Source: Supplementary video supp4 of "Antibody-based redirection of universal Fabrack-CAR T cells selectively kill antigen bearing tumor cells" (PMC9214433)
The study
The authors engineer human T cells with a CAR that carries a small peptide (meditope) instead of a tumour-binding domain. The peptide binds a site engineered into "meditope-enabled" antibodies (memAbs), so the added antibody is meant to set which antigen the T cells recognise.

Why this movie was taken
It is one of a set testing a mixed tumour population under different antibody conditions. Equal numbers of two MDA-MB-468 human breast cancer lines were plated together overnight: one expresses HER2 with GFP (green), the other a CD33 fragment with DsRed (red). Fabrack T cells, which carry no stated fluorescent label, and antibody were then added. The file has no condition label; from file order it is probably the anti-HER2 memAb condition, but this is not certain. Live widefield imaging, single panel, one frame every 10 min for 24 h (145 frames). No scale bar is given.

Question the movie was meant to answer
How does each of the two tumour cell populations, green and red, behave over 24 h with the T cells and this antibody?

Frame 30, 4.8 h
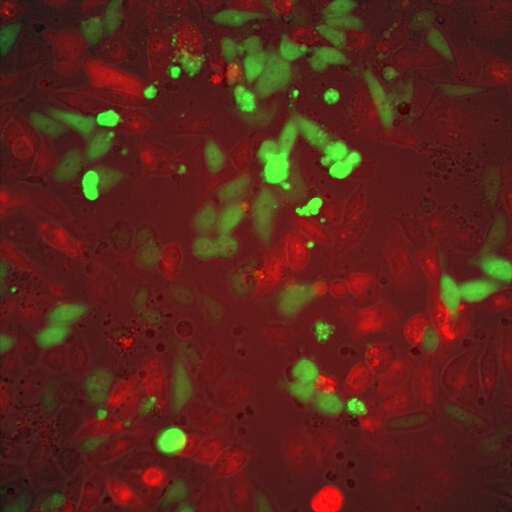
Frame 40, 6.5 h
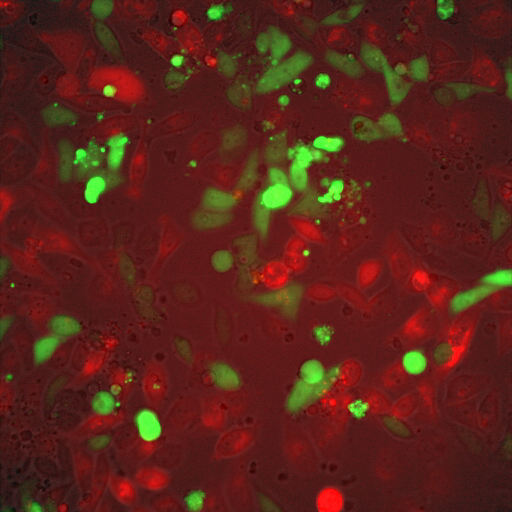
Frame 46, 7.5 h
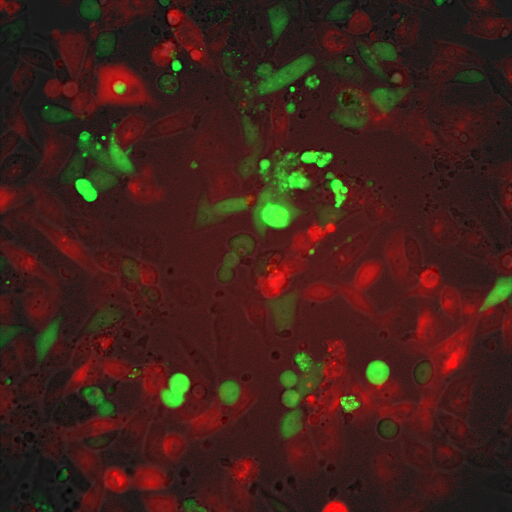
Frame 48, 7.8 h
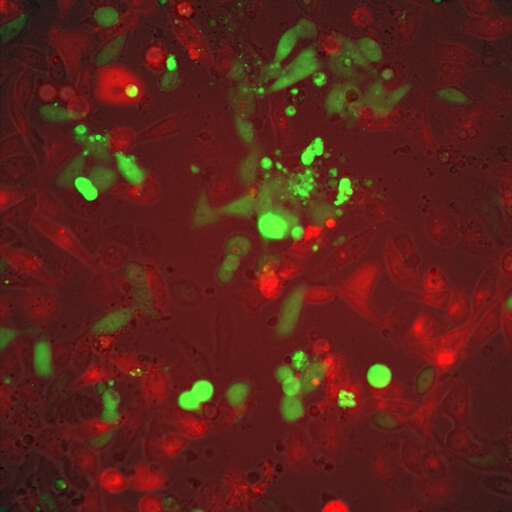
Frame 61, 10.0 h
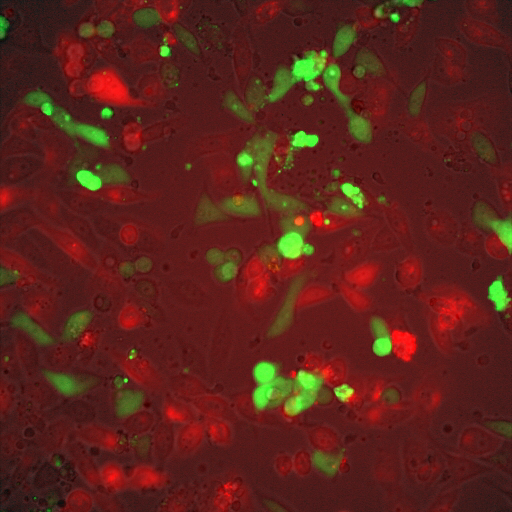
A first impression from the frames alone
A living CD33 cell takes a HER2 fragment onto or into its body for hours, then apparently releases it. Seen: a GFP sphere approaches the spread CD33 cell at 4.8 h, overlaps its edge at 5.3 h, lies within its outline near the nucleus at 6.2-8.8 h while changing position, and is no longer within it by 9.5 h. A similar GFP sphere then stays close beside this cell to about 15 h, just before the cell rounds for its prolonged mitosis. The notes do not mention it. Inference: carriage on the dorsal surface, or partial phagocytosis followed by release. Epithelial and tumour cells are known to clear apoptotic bodies, so non-target CD33 cells could handle target-cell debris, which would also produce double-positive signal. The link to the delayed mitosis is speculative.

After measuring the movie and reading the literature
Dead-cell fragment rides over a neighbour, uptake unproven
In one event, a glowing fragment of a killed cancer cell lay over a living neighbour for about four hours and then moved off whole; it shifted about independently of that cell, which fits debris on the surface better than something swallowed and released, but there is no depth information to prove it.

The missing test comes first: this is a single-plane movie with saturated GFP and no known swallowed body for comparison, so it cannot prove where the fragment sat in depth. Everything below concerns one sphere and one red cell.

In the HER2-antibody condition T cells kill green cells while red cells survive (Figure 5). A green cell near the upper left blebs and sheds a round body at about 1.3 h. Probably the same body, although two lie together at frames 20-21, wanders as debris, reaches the edge of a bright spread red cell at 5.5 h, overlaps it until 9.3 h, and is clear at 9.5 h. The first reader's observation is confirmed.

Of the reader's two explanations, surface contact is favoured over uptake and release. The sphere moved a median 4.8 px per interval while the cell moved 1.9, with correlation 0.18, and shifted up to 15.7 px relative to the cell. Its one-step mean squared displacement was the same over the cell and beside it later (62 and 59 px2). That meets the refuting condition the reader set for uptake.

Red signal is weaker evidence. Compared with neighbouring pixels inside the cell, red at the sphere was on average unchanged (-1 over 22 frames), and not lower in 11 of 13 deeper frames; it was lower in 2 of 13 and in several edge frames. Other dark holes in the cell were often near -50, but these were selected as the darkest spots and their nature is unknown.

Three measurements lean the other way. The sphere was more mobile before arrival (157 px2), as binding would predict, though it stayed slow after leaving. Its bright area fell from 87 to 67 px at exit, unexplained. And a trastuzumab-movie fragment moved less near red cells.

Overlap of loose fragments with the other colour was seen by eye in 2 of 4 other movies: one fragment at a red cell's margin with trastuzumab and red spheres over green cells with CD33 antibody. None showed a clear arrive, dwell and leave sequence on a cell body.

I put surface debris at 82% and a shallow or partial cup at 11%. Adhesion, crowding and T-cell dragging are untested as causes of the dwell, and a link to the later rounding, six hours after exit, is untested.

The paper's searched text, Figure 5 and supplement text do not mention the event; supplement pages were not viewed as images. Attachment of dead cells to epithelial cells before engulfment is already published (PMC7864402). What is left is one long overlap with no shown mechanism, so interest is low.

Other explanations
1. Shallow cup or partial phagocytosis, then release (about 11%). For: hours of contact, slower than before arrival, red lower in 2 of 13 deeper frames. Against: wandering relative to the cell, exit within one interval, no stable red exclusion.
2. Full engulfment then expulsion intact (about 3%). For: within the outline in some frames. Against: no vacuole seen, independent motion, mean red not lowered.
3. Beneath the cell, or projection without contact (about 4%). For: no z information. Against: confinement near one place.
Not exclusive with these: two different spheres at frames 33/34 (about 10%; no second candidate seen); dragging by a T cell (untested).
Link to later rounding or mitosis: n = 1, untested; the sphere left at frame 58 and rounding came at about frames 94-96, 6 h later.

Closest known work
Nearest, opened in passages: PMC7864402: dead cells on adherent epithelial cells go through attachment, early engulfment, dome and full enclosure, shown by z-stack. Same: a dead body on an adherent cell, at most their attachment stage. Differs: no enclosure shown here, and separation at the end.
PMC6695441, passages: non-professional phagocytosis in 21 normal cell lines, cancer cell cannibalism reviewed. Differs: uptake not shown here.
PMC10907354, passages: review citing release of 12-18% of internalised live entotic cells in MCF7 and MCF10A. Differs: whole live cells in vacuoles.
PMC13522565, listing only.
Left as new: only one 3.8 h overlap without demonstrated enclosure, in a CAR-T co-culture; no mechanism.

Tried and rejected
Stage drift as the cause of motion (at most 0.2 px). GFP bleed into red as the cause of yellow: the free sphere is darker than its surround in red. The core-minus-full-ring contrast was dropped as main evidence because the ring leaves the cell. GFP quenching cannot be tested (saturated). Sphere size is not diagnostic, as it was also large before arrival. First scan gave no output; rerun with simpler background. My earlier wording that no other movie matched the duration was too strong: the trastuzumab scan episode lasts 21 frames, though by eye the fragment goes on and off the margin.

